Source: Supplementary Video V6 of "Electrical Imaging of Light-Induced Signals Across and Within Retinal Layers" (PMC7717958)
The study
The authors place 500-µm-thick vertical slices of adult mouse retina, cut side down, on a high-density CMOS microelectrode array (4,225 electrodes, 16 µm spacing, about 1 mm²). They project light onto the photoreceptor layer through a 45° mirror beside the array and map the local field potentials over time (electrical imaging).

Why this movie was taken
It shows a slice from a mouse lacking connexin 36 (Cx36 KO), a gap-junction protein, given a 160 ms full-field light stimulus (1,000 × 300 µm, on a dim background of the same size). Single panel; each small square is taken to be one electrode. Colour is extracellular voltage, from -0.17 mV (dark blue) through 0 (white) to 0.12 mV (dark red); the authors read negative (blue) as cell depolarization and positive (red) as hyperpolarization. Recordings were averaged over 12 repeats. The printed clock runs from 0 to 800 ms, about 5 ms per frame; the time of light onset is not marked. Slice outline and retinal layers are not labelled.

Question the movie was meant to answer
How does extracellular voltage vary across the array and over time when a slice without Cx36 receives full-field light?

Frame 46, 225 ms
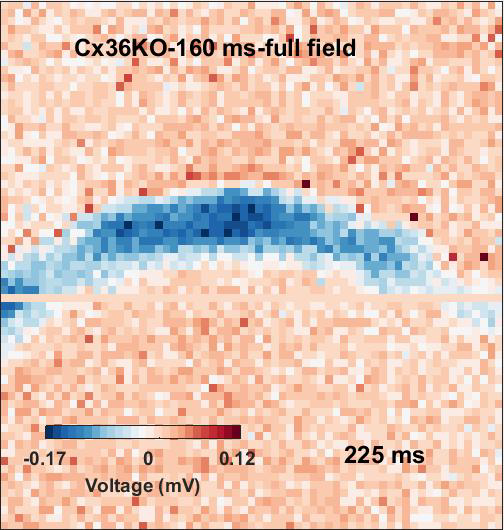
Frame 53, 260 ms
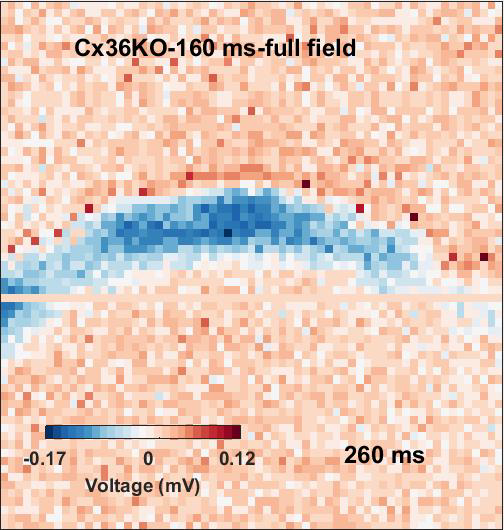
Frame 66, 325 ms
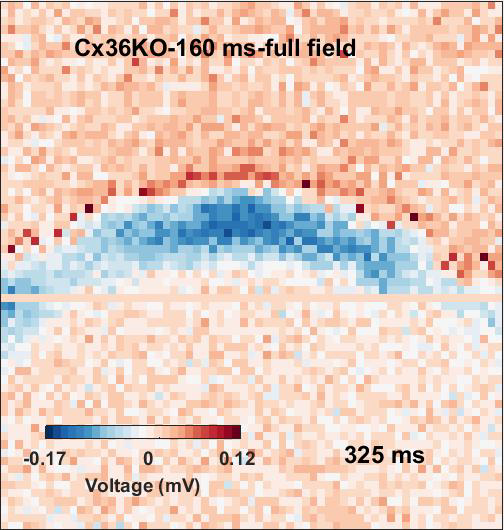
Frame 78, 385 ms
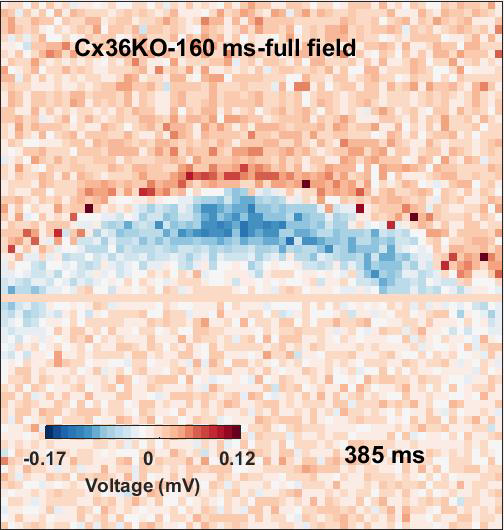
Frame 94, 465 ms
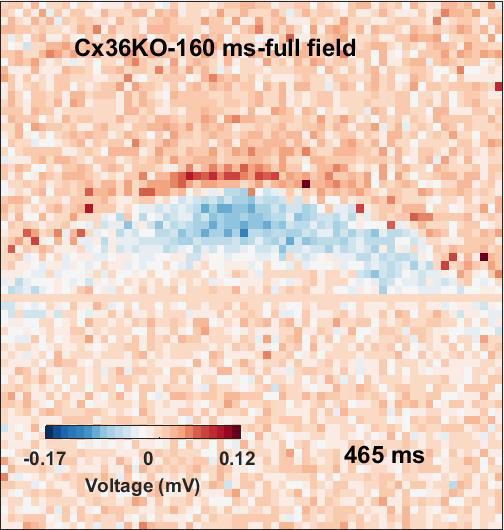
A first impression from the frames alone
A late positive source about one electrode wide, with its own rise and decay, that may be narrower than the electrode pitch. Frames: a positive line stands out from about 160 ms, while the sink is on its plateau. It becomes nearly continuous over the centre by 325 ms, stays strong to about 565 ms as the sink shrinks, then breaks up. On the sloping flanks it appears as isolated strong electrodes separated by weak ones, all on the same convex contour. Inference: a source thinner than the 16 µm pitch would look continuous where it runs parallel to a row and dotted where it cuts obliquely across the grid. That would turn the 'fixed faulty sites' into one thin tissue structure. Candidates are a distal Müller potassium source (slow PIII-like, if photoreceptors face this side), a local ion or pH change sensed at the electrode surface, or light-evoked swelling of a tissue edge that changes electrode contact. The scale clips several sites, so their true amplitude is unknown.

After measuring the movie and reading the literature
Slow positive voltage spots edge the lit retina
In one mouse retina slice, 16 isolated sensors along the light-facing edge show a slow, delayed positive voltage after a full-field flash while most sensors 16 µm away show little; one continuous ultra-thin line does not fit their positions better than random scatter does, and the cause is untested.

The causes cannot be tested here: no slice image is registered to this movie, there is no drug or ion test, and the colours are clipped. What follows is one slice.

When this Cx36-knockout retina is lit, the inner layers go negative, reaching half by about 65 ms. Later a narrow positive rim appears on the convex side. Voltages were recovered from the colour bar. Over the centre the rim is strongest in one row, 54-86 µV at 300-500 ms. On the slopes 16 isolated electrodes reach 56-120 µV; for 15 of 15 tested the neighbours average -25 to +16 µV. None of 1,235 tissue-free electrodes exceeds 50 µV.

The 15 sites share a slow waveform (r 0.85-0.99, inflated by smoothing), half-rising at 170 ms on average, range 100-270 ms. The centre half-rises earlier (115 ms) and lasts longer, so one rim with one time course is not shown. In Video 5, apparently the same slice under a small spot, the rim appears only near the spot and 15 flank sites stay nearly flat (14 against 104 µV). Permanently faulty electrodes are thus unlikely. Wild-type Videos 1-4 show no rim, but Videos 2 and 4 contain a few stray positives near the border.

The first reader's idea, one continuous source thinner than the pitch, gains no support. Within a quarter pitch of the fitted contour, 7 of 11 left and 9 of 15 right electrodes are weak. A flexible contour misclassifies 3 left and 4-6 right; synthetic lines give 0-1 and 0-3, random scatter 2-5 and 3-5. Only six synthetic runs were made per case, the right-flank sink contour fits poorly, and a kinked edge could defeat the test. Patchy contact with a ragged edge fits better, but was not observed.

The biology is largely in the paper. The convex side is the photoreceptor side (Fig. 2C). The authors report positive signals there, explain them by photoreceptor and horizontal-cell hyperpolarization with possible return current, and set them aside. Fig. 2B plots a thin red cap outlasting the sink, and the third trace of Fig. 2E dips, then rises late. An overlapping sink that decays can explain part of the delay, as in rows 22-23. Fig. 7H, this very experiment, maps only negative signals. A Müller potassium source has a literature basis but is untested; pigment-epithelium remnants (Fig. 1C/D) are speculation.

What is left as new, as far as I read, is the single-electrode patchiness with a delayed common waveform. It may be mainly a contact effect. Unclipped data with a registered edge image would decide.

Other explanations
1. One continuous tissue source thinner than 16 µm, sampled obliquely (first reader): about 15%. For: 8 hits per flank is roughly what 8 µm electrodes on a thin line could give; left-flank residual from a quadratic is only 0.49 pitch. Against: contour test; volume conduction should leave neighbours higher (inference). A frayed or kinked edge is not excluded.
2. Distal Müller/slow PIII potassium source as contributor to the slow part: about 25%, untested. For: polarity, side and delay. Against: expected to be spatially smooth; the late positive can also be a source uncovered as an overlapping sink decays (rows 22-23; Fig. 2E third trace).
3. Pigment-epithelium remnants on the photoreceptor face: about 8%, untested. For: Fig. 1C/D show scattered RPE cells. Against: different slice, no registration, usual c-wave kinetics slower.
4. Faulty or directly light-sensitive electrodes: about 5%. Against: delayed onset, response outlasting 160 ms, edge location, near silence in Video 5. Not fully excluded, since Video 5 also sends less light to these electrodes.
5. pH/ion sensing at the chip surface, or swelling that changes contact: about 6%, untested.
Contributors overlap, so these do not sum to 100.

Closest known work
Nearest: PMC7717958 (opened, the source): same positive photoreceptor-side signal, thin late cap, late third trace. Left over as new: only the isolated flank electrodes and their shared delayed waveform, in one slice. PMC4969741 (opened, passages): flat-mount micro-ERG in mouse; says the c-wave combines an RPE positive and a Müller negative potential from light-induced subretinal potassium change, and that barium inhibits glial slow PIII; no slice or single-electrode pattern. PMC7669900 (opened, passages): mouse intraretinal probe; LFP polarity reverses with depth in 20 µm steps; no thin late layer in the passages read. PMC5587531 (abstract only): RPE Kir7.1 and c-wave. PMC12197074 (abstract only): intraretinal profiles in rat.

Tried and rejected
Permanently faulty electrodes: unlikely from Video 5 and coherent waveforms. Inverted copy of the neighbouring sink: rejected by a half-rise about 105 ms later. Noise: 0 of 1,235 tissue-free electrodes above 50 µV. One smooth sub-pitch line: fits no better than random scatter, not excluded if the edge is kinked. Knockout-specific effect: not supported; both positive movies are KO, apparently one slice, and Fig. 2B plots a similar cap. Against my own reading: poor right-flank contour, few synthetic runs, different centre and flank timing, stray near-border positives in Videos 2 and 4. A first decode ran out of memory and was redone.

